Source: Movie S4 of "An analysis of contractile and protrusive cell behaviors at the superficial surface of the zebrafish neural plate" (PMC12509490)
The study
The authors use live confocal (Airyscan) imaging and serial block face electron microscopy in zebrafish embryos to study how cells behave at the superficial surface of the neural plate in the future hindbrain, at the stage when the plate converges to the midline and internalizes to form the neural keel. They also study its relation to the overlying non-neural enveloping layer.

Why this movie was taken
It is part of the basic description of actin at the plate surface. The embryo is Tg(actb1:GFP-utrCH), with no mutation or treatment mentioned, at about 11.5 hours post-fertilization. GFP-tagged utrophin binds actin and is shown in grayscale; the whole cell population is labeled, not a mosaic. Single panel, dorsal view. Labels: np, neural plate; evl, enveloping layer, whose cells appear around the plate because the embryo surface is curved. Frames are 15 s apart; 60 frames, so about 15 min. Scale bar 10 µm. Anterior and midline directions are not stated, nor is whether frames are single planes or projections.

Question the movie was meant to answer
How is actin distributed at the superficial surface of neural plate cells, and does this change over time?

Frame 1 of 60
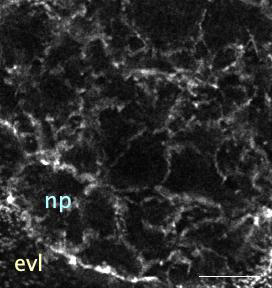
The neural plate here is a sheet of future hindbrain cells lying beneath the enveloping layer, a thin non-neural epithelium that covers the embryo. At this stage the plate cells converge on the midline and move inward to build a solid keel. They are not yet a conventional epithelium, but earlier work shows that medial plate cells shrink their dorsal surfaces in a myosin-II-dependent way, by about half in an hour, while lateral cells keep theirs (PMC6372647). GFP-utrophin binds filamentous actin, so it reports where the superficial cortex and protrusions are rich in it, and the time series can show whether that actin is steady or pulsing.

For now, the plate cells concentrate actin at their borders and keep most of their central surface sparse. The border network is uneven: thin single lines in places, broad, fuzzy or looped patches in others, which may be overlapping protrusions or ruffled membrane. Some could belong to the enveloping layer, whose basal side also carries protrusions in earlier stages (PMC2700972). Cell outlines vary, with some surfaces around 10 µm across and others much smaller, perhaps already narrowing. At the plate's edge, enveloping layer cells show dense actin puncta, which at this age precede their microridges (PMC6704121), and a smooth, strong actin line that is likely one of their junctions. One frame cannot show contraction.

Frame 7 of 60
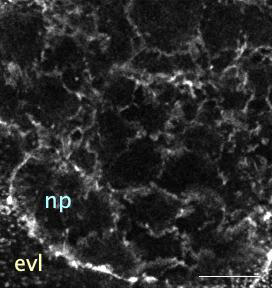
The plate cells rebuild their border actin within tens of seconds, while the cells themselves largely keep their places over these 90 s. Around the cell at the plate's edge near the enveloping layer, the thick, looped actin along its inner side breaks into beads, then thins and dims. On its outer side, a smooth, thin arc emerges within the first frames and sharpens. Because it runs straight out of a bright spot on the enveloping layer's border, it may be the lower edge of that layer rather than the plate cell's own cortex. The smooth line between two large central cells also fades into patches. Turnover this fast and local suggests actin assembling and disassembling in ruffles or small protrusions over neighbours, rather than a stable contractile belt. A slight change in focal depth could also sharpen or blur individual borders, so the arc need not be newly built.

The enveloping layer's strong border persists, a steadier structure than the plate's network. Central surfaces stay mostly sparse, with no clear actin pulse followed by shrinkage. A tiny actin ring, about 2 µm across, is now distinct among the plate cells; it may be a very small exposed surface or a membrane fold.

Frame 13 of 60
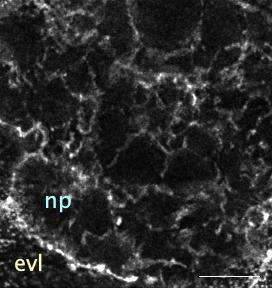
The plate cells keep assembling and dismantling border actin locally, and some of this is reversible. The line between the two large central cells, which had broken into patches, returns as a smooth, thin contour meeting at a clear vertex over roughly the last 45 s, while both surfaces stay about as large. Cortical actin is therefore probably re-forming at a persisting contact, although a small focal shift could contribute.

Beside the labelled edge cell, inner border actin gathers into a bright loop, then disperses into a speckled patch within about 30 s, as expected of a ruffle or small fold collapsing. The tiny ring stretches and breaks up instead of closing, which argues against steady constriction of a small exposed surface. A small rounded neighbour gains a strong, sharp outline. That outline is continuous with the enveloping layer's border, so it could be a reinforced plate cell or a rounded basal lobe of the layer above.

The border with the enveloping layer persists but narrows from a fuzzy band to a beaded line, so it is less static than I suggested.

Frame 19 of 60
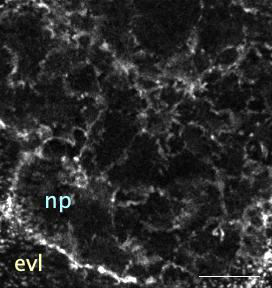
The plate cells continue to remodel superficial actin faster than they rearrange. The strong outline I noted on the small neighbour of the edge cell was transient: it breaks into patches within about 45 s. Beside it a rounded, actin-poor pocket opens and widens over the next 45 s, becoming bounded by a smooth, thin actin arc. This resembles a bleb, where membrane bulges free of the cortex and actin then reassembles beneath it, but a fold, a gap between cells or the curved edge of an enveloping layer lamella would look similar in this focal plane. The adjacent speckled patch persists and re-forms into small loops, consistent with ongoing ruffling.

The contact between the two large central cells loses the lower part of its line, leaving a short segment and dots, which supports repeated weakening and rebuilding of cortical actin, or repeated focal shifts. Next to them, a cluster of small cells briefly shows spiky, radiating actin, possibly a medial surface pulse, though no clear shrinkage follows. The enveloping layer border stays continuous and strong, unlike the plate's network.

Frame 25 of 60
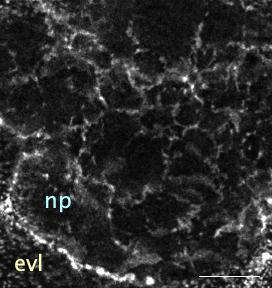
Plate cells in the small-cell cluster switch from actin spread over their surfaces to actin at their borders. The spiky, radiating actin I noted disperses within about 45 s, and over the next minute thin outlines meeting at vertices emerge around several small surfaces. This order fits a medial actin pulse that subsides and leaves actin at the contacts, or dorsal protrusions that withdraw and uncover them. These small surfaces do not clearly shrink, so any constriction is slight, and a focal shift could add to the sharpening.

Between the two large central cells, actin rebuilds the contact once more: the short surviving segment brightens, then extends into a nearly complete line by the end of the interval. On its other side, the large cell nearer the edge cell is overlapped by a soft actin haze, probably a neighbour's protrusion, and its actin-poor surface is now somewhat smaller, about 50 µm².

Near the edge cell, the rounded pocket loses its arc within about 45 s and is gone, a lifetime compatible with bleb retraction but not proof of it. The speckled ruffle beside it also thins out. The enveloping layer border persists, more beaded.

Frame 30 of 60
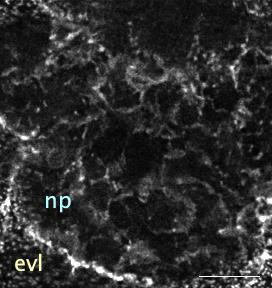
Plate cells now shift actin between contacts and surfaces in both directions. In the small-cell cluster, the thin outlines that sharpened earlier break into patches within about 75 s, so that border phase was transient. At the cluster's far edge, actin spreads from a cup-shaped border as a hazy fan, without clear shrinkage. This fits a medial pulse or a dorsal ruffle, but it could also be a basal lamella of the enveloping layer.

Along the edge cell's inner side, a fuzzy band sharpens into a line over about 30 s, then a second strand separates from it, probably a fold or ruffle. The jagged contact beside it straightens, possibly under brief tension, before fading. Small neighbours gain outlines meeting at a vertex, while the edge cell's outer arc breaks up at one end. These opposite local changes make a uniform focal shift an incomplete explanation, though tilt could contribute.

Of the two large central cells, the one nearer the edge cell becomes a narrower, upright oval, slightly smaller than before. Another large cell next to the pair develops a broad, rounded actin rim, perhaps a sheet-like protrusion. The enveloping layer border persists.

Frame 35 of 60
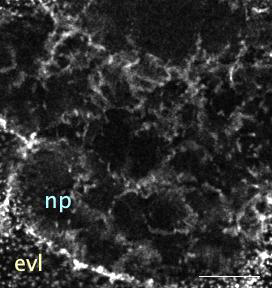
Plate cells keep exchanging smooth contacts for ruffled ones, and one large cell begins to lose exposed surface. Of the two large central cells, the one nearer the edge cell now shows only about 35 µm² of actin-poor surface, against nearly 50 µm² earlier, as dense, ruffled actin builds along its lower side. The cell may be constricting its surface, or neighbours' protrusions may be covering it; the label cannot separate these.

Along the edge cell's inner side, the paired strands I noted merge into a bright patch within about 30 s, then break into short spikes pointing over the small neighbour, as expected of a fold collapsing into a ruffle or small protrusions. That neighbour's clear three-way vertex loses an arm, leaving a curved line that fades. The edge cell's middle surface stays actin-poor without obvious shrinkage.

In the small-cell cluster, a radiating focus gathers and loosens within about 45 s, perhaps another medial pulse. The neighbouring large cell's broad rim has not advanced, weakening my protrusion reading; a line sharpens along its lower side instead.

The enveloping layer border persists, but its corner by the edge cell becomes a bright, multi-armed node, possibly reflecting local tension or junction remodelling.

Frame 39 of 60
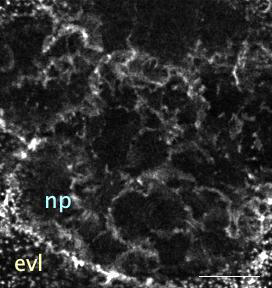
A large plate cell goes on losing exposed surface while its neighbours keep theirs. The one of the two central cells nearer the edge cell shrinks from roughly 35 to 25 µm² over about a minute, with dense actin along its lower side and a soft sheet reaching over it from the opposite neighbour. That neighbour and the large rounded cell beside it do not shrink, so a general focal change is an incomplete explanation. Constriction of one cell, or protrusions closing over it, would both fit.

Elsewhere, border actin is redistributed without shrinkage. Around the large rounded cell, the lower line breaks up over about 60 s as actin builds along the opposite side, and the hazy surface of a small cell near the enveloping layer clears into a curved outline.

At the far corner, an arched band thickens, and a faint actin sheet spreads beyond it over the darker surface. The arch continues into the line that leaves the enveloping layer's punctate corner, so it is probably the ruffled basal edge of an enveloping layer border, and the sheet one of its lamellae, rather than a small plate cell. The enveloping layer's multi-armed node compacts as its arms shorten, so that spiky form was transient.

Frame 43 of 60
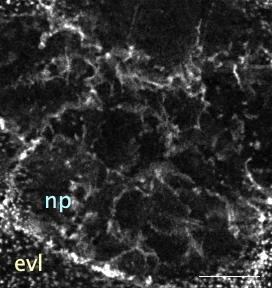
The shrinking central plate cell closes further while the actin beside it gathers. Its actin-poor surface falls to about 15–17 µm² over this minute, as the band along its lower side draws into a compact, triangular actin focus with arms running between the surrounding cells. Such a convergence fits contraction around a narrowing surface, though a neighbour's fan-shaped protrusion pushing over it would look alike. The adjoining actin-poor surfaces remain large.

At the far enveloping layer corner, the faint sheet disappears within about 45 s while the arch persists, as expected of a short-lived lamella. Patchy actin continuing from the arch gathers over about 30 s into a straighter strand with short side branches, probably more of the same border. Near the opposite enveloping layer edge, a small plate cell's hazy dome sharpens mainly in the last 30 s into angular outlines with a clear vertex.

The large rounded surface becomes less clear: its rim weakens and fine strands cross it. It may be overlapped by neighbours' protrusions or forming its own bundles; no closing ring accompanies the change. The enveloping layer's border remains strong, its former node now a thick, armless segment.

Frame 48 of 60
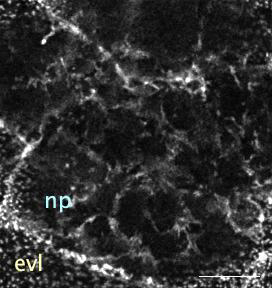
The enveloping layer's border becomes visible across part of the plate. At the far corner, the arch straightens over about 45 s and aligns with neighbouring segments in a nearly continuous diagonal line with a short side arm. It leads out of the layer's punctate corner like one of its junctions. Puncta have also become more prominent at the other edges of the plate, so the imaged level has probably moved slightly toward the enveloping layer, and the straightening need not mean that plate contacts came under tension. The ruffled band continuing from it resolves into brighter, narrower strands and small loops, perhaps basal ruffles of the same border.

Beneath, the shrinking central plate cell is reduced to about 10 µm², less than 4 µm across. Near the plate's edge, a small cell's angular outline and vertex fade within about 30 s. Beside it, a rounded, actin-poor pocket opens and widens to roughly 5 µm beneath a bright arc, another bleb-like event, or a surface newly exposed as a protrusion withdraws. The large rounded surface loses most crossing strands as actin gathers into a spiky focus at its margin, favouring transient overlap or bundling.

The enveloping layer's border persists elsewhere, but its thick segment partly separates into beaded loops.

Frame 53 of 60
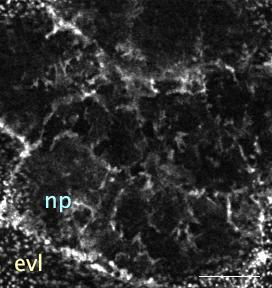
Plate cells keep opening and closing small surfaces beneath an enveloping layer border that is now partly in view. The diagonal line at the far corner becomes patchy within about 60 s, while its end stays strong as a branched node, which looks like a corner where enveloping layer cells meet. The shrinking central plate cell can no longer be outlined. A fan-shaped actin sheet lies at its side, so the cell has either almost left the surface or been covered.

Near the plate's edge, the rounded pocket's arc shortens as diffuse actin fills beneath it, within about 45 s. Beside it, a new actin-poor surface, about 3–4 µm across, becomes outlined over the last 30 s. This repeated opening and filling fits blebs or withdrawing protrusions, though folds remain possible. Along the large edge cell, a separate smooth arc emerges within 45 s, leaving a dark crescent beside its neighbour, perhaps a similar bulge.

Across the plate, the fuzzy side of a rounded structure condenses into a straight, bright contact without clear shrinkage. It adjoins a bright enveloping layer corner, so it could be a plate cell or a lobe of that layer. The nearby spiky focus fragments. The enveloping layer's beaded loops partly recompact into a thick, continuous border.

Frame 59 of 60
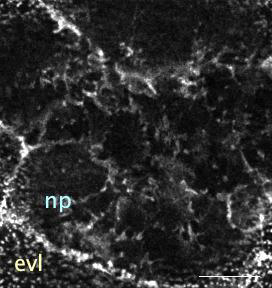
Plate cells re-form narrow contacts around the large edge cell. Over about 60 s its smooth arc flattens and extends to the enveloping layer's bright node. The node already had another arm leading over the plate, so one of these lines is probably an enveloping layer border and the other a plate cell contact. Either reading, reinforcement of a contact or an edge coming into focus, is better supported than the bulge I suggested.

On its opposite side, the small pocket's outline blurs and recedes. In the last 45 s a thin line appears along the edge cell's lower margin, bounding a new actin-poor surface several micrometres across, probably exposed as a protrusion or fold withdraws. The edge cell is better outlined but no smaller.

Where the central cell narrowed out of view, the fan-shaped actin sheet persists with a rounded margin, as a broad lamella would. Beside the far enveloping layer border, haze and strands resolve into rounded outlines. The straight contact across the plate persists as part of a rounded rim, with patchy actin over that surface and no clear shrinkage. The enveloping layer border remains strong.

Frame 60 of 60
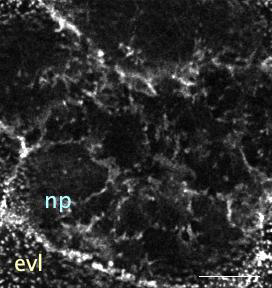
Plate cells hold their positions in this last 15 s while the finer border actin keeps changing, so the movie ends without settling into a stable junctional network. The edge cell's new lower contact persists, slightly crisper, whereas the line linking it to the enveloping layer's node becomes patchier and its inner corner gains a diffuse actin patch, perhaps a small ruffle. The rounded outlines I just noted already blur into strands. Across the plate, the rounded structure keeps its straight contact but loses continuity along its lower rim. One interval cannot separate such changes from focal flicker, but they match the turnover seen throughout.

Over about 15 min, plate actin is enriched at borders yet patchy and short-lived, while the enveloping layer's border is steadier. Most surfaces do not clearly shrink, but one large central surface fell from about 50 µm² to 10 µm² and was then lost. Real constriction or covering by neighbours' protrusions could explain it. Elsewhere, 15 min is short for a process that in earlier work halved medial surfaces over an hour (PMC6372647), so slower constriction is not excluded.

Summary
Neural plate cells lie beneath the enveloping layer and, at this stage, converge and internalize. Their superficial actin, reported by GFP-utrophin, forms an irregular border network around mostly actin-poor surfaces. At the start, thin contacts coexist with fuzzy bands and loops. Over about 15 min these forms are repeatedly exchanged, often within 30–60 s, while most cells largely keep their positions.

Around 4.5 min, a rounded, actin-poor pocket beside the edge cell gains a smooth arc, and the small-cell cluster shows radiating actin. The pocket is gone and the radiating actin has given way to short-lived outlines by about 6 min. From about 7 to 12 min, one of the two large central cells narrows from nearly 50 to about 10 µm² of exposed surface as actin gathers beside it; it can no longer be outlined by 13 min. Around 11.75 min, an aligned diagonal border appears, probably part of the enveloping layer. By the end, the edge cell is better outlined but not clearly smaller. The enveloping layer keeps a strong, though remodelling, border throughout.

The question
The movie answers this largely. Actin is enriched at plate cell borders but unevenly, with thin lines, ruffled patches and generally sparse central surfaces (frame 1). The pattern changes continually: pockets and radiating actin appear (frame 19), ruffles and strands replace contacts (frame 35), and different borders are prominent at the end (frame 60). Some surface actin appears pulse-like, but no regular rhythm was established. One surface clearly shrinks (frames 28–48); the others show no clear loss, although broken outlines prevent following most of them, and 15 min is short for a constriction that elsewhere halves medial surfaces in an hour (PMC6372647). In a companion recording with this reporter, actin 1.2–3.6 µm deeper forms simpler outlines, so much of the ruffling is superficial. Because every cell is labelled, ownership is uncertain: some lines and sheets probably belong to the enveloping layer, whose actin puncta become more prominent as the movie proceeds, suggesting a slight shift of the imaged level toward it.

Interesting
First, one large central surface shrinks to roughly a fifth in about 5 min while adjoining actin-poor surfaces stay large (frames 28–48). The loss of visible surface is clear; its cause is not. It could be a burst of constriction before internalization, or neighbours' sheets closing over the cell. Mosaic membrane labelling in z-stacks, with myosin imaging, would separate these.

Second, rounded, actin-poor pockets open beneath arcs and then fill or disappear within a minute or so (frames 13–25 and 43–53), and radiating actin disperses before outlines sharpen (frames 19–25). The pockets could be blebs, with low-to-moderate confidence; folds, withdrawing protrusions or enveloping layer lobes also fit. The radiating actin could be a medial pulse without lasting shape change, with low confidence. Separate plate and enveloping layer labels, plus a junction marker, would test both.

Third, an arched, ruffled band with a brief lamella straightens into a diagonal line that ends in a branched node (frames 35–53). It continues from an enveloping layer corner, and a companion movie labelling only that layer shows similar ruffled basal edges resolving into straight borders. It is therefore probably an enveloping layer border with basal protrusions touching the plate, with moderate confidence. An enveloping-layer-specific actin marker in a second channel would settle it.

